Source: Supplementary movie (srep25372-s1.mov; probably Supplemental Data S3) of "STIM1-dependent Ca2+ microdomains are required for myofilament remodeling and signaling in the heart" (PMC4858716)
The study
The authors delete STIM1, a calcium-sensing protein of the endoplasmic/sarcoplasmic reticulum, in mouse heart muscle, and overexpress it in cultured neonatal rat ventricular cardiomyocytes, to test what it does to heart function, the cytoskeleton and calcium signals.

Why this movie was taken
It probably belongs to the overexpression experiments, in which live neonatal rat cardiomyocytes are infected with a lentivirus carrying YFP-STIM1. Such cells can beat in culture. Green would then show where YFP-STIM1 is, not calcium. The file has no specific caption; the paper also images a STIM1-GCaMP6 fusion, whose green signal also depends on calcium, so the identity of the marker is not certain. Single panel, one fluorescent cell on a dark background, 200 frames. No clock or scale bar is visible in the frames supplied; frame interval and scale are not given.

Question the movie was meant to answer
How is the green signal distributed in the living cell, and how do the cell and the signal move or change over time?

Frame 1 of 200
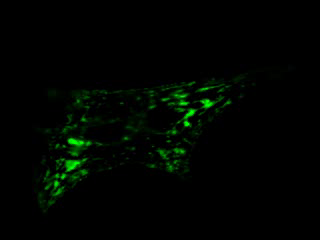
The system is probably a cultured neonatal rat ventricular cardiomyocyte, spread on its substrate and drawn out into pointed ends. In such cells each beat begins when calcium enters through the surface membrane and triggers further release from the sarcoplasmic reticulum (SR). Calcium then activates the myofibrils and is pumped back. STIM1 spans the ER/SR membrane and senses calcium in the lumen. In other cell types, depleted stores make STIM1 oligomerise and gather where the ER meets the plasma membrane, opening Orai channels; with full stores it is spread through the ER and can ride growing microtubule tips. The movie asks where the tagged STIM1 sits in a living cell, and whether it moves on its own or is carried by contraction.

At this moment STIM1, assuming the label is YFP-STIM1, is concentrated in patches and short streaks toward the cell's ends, many lying along the direction in which each end is stretched. Fainter strands and puncta cross the middle, skirting two dark ovals that are probably nuclei, which exclude an ER protein. The patches could be ER–plasma membrane junctions, thicker SR or clusters caused by overexpression; clustering alone does not prove empty stores. If the label is STIM1-GCaMP6, brightness would also reflect local calcium. One frame cannot show whether the cell is beating.

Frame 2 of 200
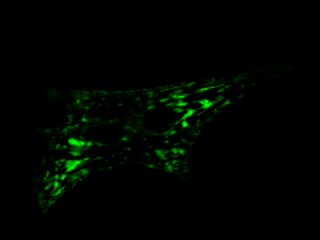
The cell appears to be starting to contract, and its STIM1-bearing membranes are being carried along. Patches on one side of the middle, around the nucleus nearer the long tapered end, shift inward together, while those in the opposite arm move slightly the other way, toward them. The extreme tips barely move. Opposed movement rules out simple stage drift and fits myofibrils shortening between ends held by adhesions. The patches largely keep their shapes and spacing, so STIM1 is probably riding on ER/SR tethered to the contractile lattice rather than being transported or newly clustered.

Underneath, a calcium rise is probably driving crossbridge cycling, but it is not seen here: the patches do not brighten clearly as they move. That fits YFP-STIM1 better than a calcium-dependent fusion, without settling it. Small changes in faint strands may reflect tilting through focus. Relaxation back to the starting positions would confirm a beat.

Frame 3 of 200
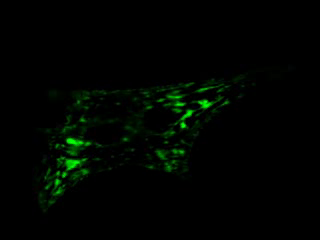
The cardiomyocyte is still contracting, and both arms now give way toward the middle. STIM1 patches beside the nucleus nearer the long tapered end move farther inward than in the first step, with shifts that fade to almost nothing toward the anchored tip. The region around that nucleus is therefore probably shortening and stretching the segment between it and the tip, as expected when the ends are held.

The opposite arm joins in unevenly. Its lower large patch and the smaller patches nearer its tip move inward, away from that tip. The upper large patch alone shifts sideways toward the cell's outer edge. Myofibrils there are probably pulling in different directions, since this arm bends toward its tip and has a second, broader edge to pull against. A local relaxation of the upper part could also explain its shift, but not the inward movement lower down.

One large patch looks slightly compressed lengthwise, consistent with deformable ER/SR. STIM1 shows no clear brightening or new clusters, so mechanical carriage remains the best explanation.

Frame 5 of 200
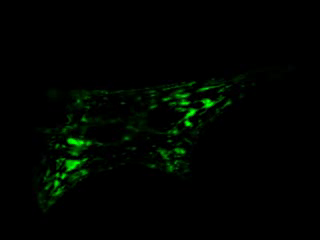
The cardiomyocyte is now relaxing, which makes a beat the best explanation for the earlier shortening. STIM1 patches beside the nucleus nearer the long tapered end swing back outward while the anchored tip stays still. Closest to the nucleus most of the return happens in the first frame step. Patches farther along the arm make as much or more of theirs in the second, so the recoil reaches the tip side later. By this frame these patches lie slightly farther out than where they began, so the recoil overshoots the starting position.

The opposite arm also reverses: small patches near its tip move outward again, and the upper large patch returns from its sideways shift. This supports local shortening there during the beat. Underneath, SERCA and sodium–calcium exchange are probably clearing calcium, so crossbridges detach while titin and the stretched cell segments recoil.

STIM1 keeps its pattern and shows no clear brightness change. Two neighbouring spots below this nucleus draw into one oval as they move outward, probably through membrane deformation or tilt rather than STIM1 clustering. Reversible motion strengthens the case for mechanical carriage.

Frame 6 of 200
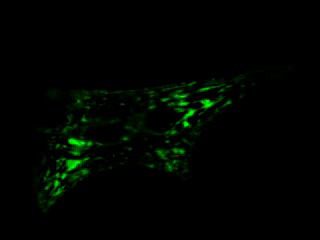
The cardiomyocyte is starting to shorten again, so the earlier twitch was probably one of a series of beats. STIM1 patches beside and below the nucleus nearer the long tapered end all move inward together, the shift fading to almost nothing toward the anchored tip. The large patches in the opposite arm edge the other way, toward the middle, while those near that arm's tip hold still. This repeats the pattern at the first onset, about four frames ago, as expected if each beat loads the same myofibrils and adhesions. Neonatal cardiomyocytes commonly beat spontaneously, so a new action potential and SR calcium release are probably driving it, though neither is seen.

The oval below the nucleus separates into two lobes again, supporting reversible membrane deformation or tilt over fusion of STIM1 clusters. STIM1 otherwise keeps its pattern, without a clear cell-wide brightening as shortening begins, which still favours YFP-STIM1 over a calcium-dependent fusion but does not settle it.

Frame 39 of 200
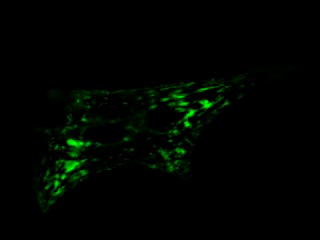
The cardiomyocyte has kept beating, unevenly, with no lasting rearrangement of its STIM1 membranes. Inward swings of the longer arm recur every four to seven frames and vary several-fold in size. After many of them, the patches around the nuclei and in both arms are the same ones, with their arrangement restored and almost no loss of signal. Over this short span STIM1 is therefore probably held in stable ER/SR domains that the myofibrils carry back and forth. The two spots below the nucleus nearer the long tapered end separate when carried inward and merge when carried outward, so that change is mechanical or focal, not clustering.

At this frame the cell is relaxing from a beat that brought both arms inward one frame earlier. Patches beside that nucleus have already swung outward, while those nearer the tip are still inward. The recoil therefore probably passes along the arm with a delay. Active shortening of the arm could give the same momentary spacing, but in the few brief rests so far the next movement was inward, as contraction toward the middle predicts.

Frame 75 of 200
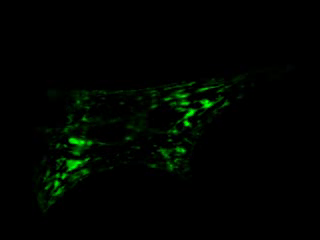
The cardiomyocyte is still beating, and its STIM1 membranes have not been remodelled. The same patches and streaks fill both arms and skirt the nuclei, and their offsets since the last note fall within a single beat's excursion. STIM1 shows no sustained brightening, new clusters or net migration, so the marker is probably held in stable ER/SR domains carried by the cytoskeleton.

The two arms are out of step here. The large patches of the shorter arm jump inward mostly in one frame step and are near their inward extreme now. Patches beside the other nucleus reached theirs one frame earlier and have already swung back out. A few frames before, the shorter arm made a large swing in and out while the longer arm moved much less. The arms therefore probably do not shorten as one unit, through uneven myofibril alignment, unequal adhesion or delayed activation. The shorter arm's strokes are abrupt in both directions, so stroke speed does not reveal which is active; four to five frames per beat is too coarse for that.

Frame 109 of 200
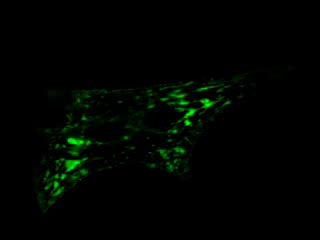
The cardiomyocyte keeps beating and its STIM1 membranes are still not remodelled. The same patches and streaks mark both arms, the nuclei still exclude the signal, and there is no sustained brightening, new clustering or migration. After several more beats, STIM1 is therefore probably still held in stable ER/SR domains. Trafficking along microtubule tips is not resolved here.

In the latest beat, patches beside the nucleus nearer the long tapered end slide inward over about three frame steps, then return outward in one or two. Patches on that nucleus's inner side move outward too but by less, and those near the tip have barely begun to return. The recoil is therefore spread along the arm rather than moving it as a block. The outward stroke is the faster one here, but the start of beating from rest points the other way: after a near-still spell around frames 95–96, both arms first moved inward, toward each other. That fits active shortening inward, with elastic recoil outward. No calcium-like brightening accompanies either stroke, though sampling this sparse could miss one.

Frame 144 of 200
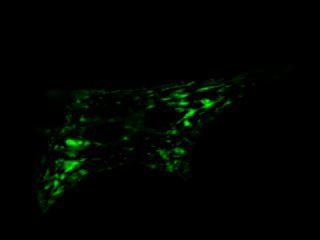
The cardiomyocyte is still beating, though unevenly, with near-still spells between some swings, and its STIM1 membranes have not been lastingly remodelled. The same patches and streaks occupy both arms, and the nuclei still exclude the signal. The slightly different positions since the last note fall within one beat's excursion. STIM1 shows no sustained brightening or new clustering. The whole cell is now about 7% dimmer than at the start, evenly across its regions, which is probably photobleaching rather than loss of STIM1.

This beat shows the order of events from rest. The large patches of the shorter arm drift inward until the cell is nearly still, then jump inward in one step, as patches beside the other nucleus also move inward. Over the next two steps both groups swing back out, the longer arm first. Two arms converging from rest is what active shortening between held ends predicts, so the outward swing is probably recoil even though it is quick. The two large patches move broadly together, so the SR holding STIM1 is probably tethered to the same contractile framework. A signal without beat-linked flashes modestly favours YFP-STIM1, but sparse sampling could still hide calcium transients.

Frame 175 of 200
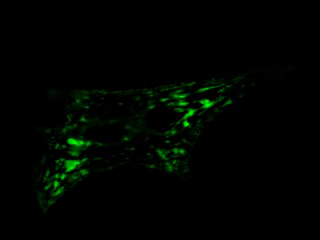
The cardiomyocyte is still beating with its STIM1 membranes intact. The same patches and streaks line both arms and skirt the nuclei, and nothing has newly clustered, so STIM1 is probably still held in stable ER/SR domains that the contractile lattice carries. The signal has faded evenly to about 10% below its starting level, as photobleaching would do. The two spots below the nucleus nearer the long tapered end are separate, within their usual range over a beat.

This beat is a strong, convergent one. In a single frame step, around frames 171–172, patches beside that nucleus jump inward while the shorter arm's large patches jump inward from the other side, so the two arms close on the middle together. The outward return then spreads over about three frames, with the shorter arm turning back about a frame before the other. Fast convergence followed by slower recoil is what myofibrils shortening between held ends should produce. Four or five frames per beat could still distort apparent speeds. No clear calcium-like flash accompanies the stroke.

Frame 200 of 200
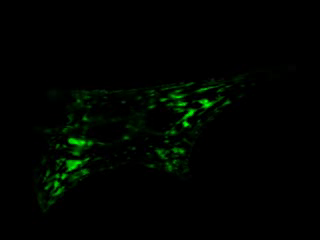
The cardiomyocyte is still beating at the end of the movie, with no lasting remodelling of its STIM1 membranes. Patches in both arms lie slightly closer to the middle than in the last note, but this offset is within one beat's excursion, and the cell's tips remain almost fixed. STIM1 is probably still held in stable ER/SR domains, which the myofibrils carry against those anchored ends. The even dimming, now about 10% since the start, has not changed the pattern.

In these last frames the region around the nucleus nearer the long tapered end does not move as one block. Patches beside it move inward for about two frame steps and are returning by the third, while those above it are still travelling inward and turn back only in the final frame. A stronger beat a few frames earlier, after another near-still spell, began with both arms moving inward, so active shortening is probably the inward phase.

The two spots below that nucleus separate near the inward extreme and draw together again, supporting reversible deformation or tilt. STIM1 shows no sustained brightening or new clustering, which suggests no large store-depletion response here, but calcium itself was not established by this signal.

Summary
The cell is probably a neonatal rat cardiomyocyte that beats throughout frames 1–200, carrying its STIM1-bearing ER/SR with it. Calcium-driven crossbridge cycling and elastic recoil would explain the motion, although neither calcium nor force is measured. Frames 1–5 show the first swing inward and back of patches beside the nucleus nearer the long tapered end, and frame 6 begins another. Similar swings continue to frame 200, most often four to six frames apart but ranging from three to ten, with variable size and brief near-still spells. No single steady rhythm fits them, even allowing for coarse sampling; uneven frame timing cannot be excluded, and the true rate is unknown.

The tips stay almost fixed, so adhesions probably make the myofibrils strain the cell internally rather than draw in its ends. The inward swing is probably active shortening. After nearly all of about fifteen near-still spells, patches in both arms moved first toward the middle, and in the strong beat at frames 171–172 the arms closed together in one step. The outward swing, often just as quick, is then recoil. Speed alone is a poor guide: in isolated adult rat ventricular cells 80% relaxation takes no longer than shortening (PMC7396550). Patches keep their identity and arrangement from frame 1 through frames 39, 144 and 200, without lasting clustering or brightening, so STIM1 is probably held in stable membrane domains.

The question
The movie answers partly. Distribution is clear: the marker forms patches and streaks concentrated in both arms, with fainter strands and puncta through the middle, and is excluded from two probable nuclei (frame 1). Motion is also clear: patches oscillate by about 1–2% of the cell's length and return, with no net migration (frames 1–6, 39, 144, 200). The whole cell dims evenly by about 10%, probably through photobleaching; beyond that, total signal varies by no more than about 2% from frame to frame. Flicker in the kymograph can come from patches crossing the sampled line.

The marker's identity is not settled. The lack of beat-linked flashes modestly favours YFP-STIM1 over STIM1-GCaMP6, but sparse sampling could miss transients. Store filling, Orai coupling and STIM1's effect on beating, including its irregularity, cannot be judged without controls.

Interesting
1. The arms do not move as mirror images. The shorter arm's large patches lie farther outward in frame 144 than in frame 5; in frame 75 they are inward while those beside the other nucleus have already swung out. Within the longer arm, motion near the tip lags that beside the nucleus by most of a frame. Separate contractile segments, viscoelastic spread or delayed activation could explain this. Confidence in the delay is moderate. Faster imaging with a calcium dye, labelled sarcomeres and traction-force microscopy would test it.

2. STIM1 patches persist through many beats, many aligned with the stretch of each arm. They could be junctional SR, ER–plasma membrane contacts or overexpression aggregates. In skeletal muscle, desmin binds STIM1 and restricts its migration (PMC8492340), one possible tether here. Persistence is well supported; identity is not. Desmin, junctophilin-2 and Orai1 co-labelling, TIRF, photobleaching recovery, store depletion and endogenously tagged STIM1 would separate these.

3. Two spots below the nucleus nearer the long tapered end repeatedly separate when carried inward and merge when carried outward, probably because flexible ER/SR deforms or tilts. Confidence in a mechanical or focal cause is good, because the change follows position closely. Fast volumetric imaging, then blebbistatin to stop contraction while monitoring calcium, would distinguish this from calcium-linked clustering.

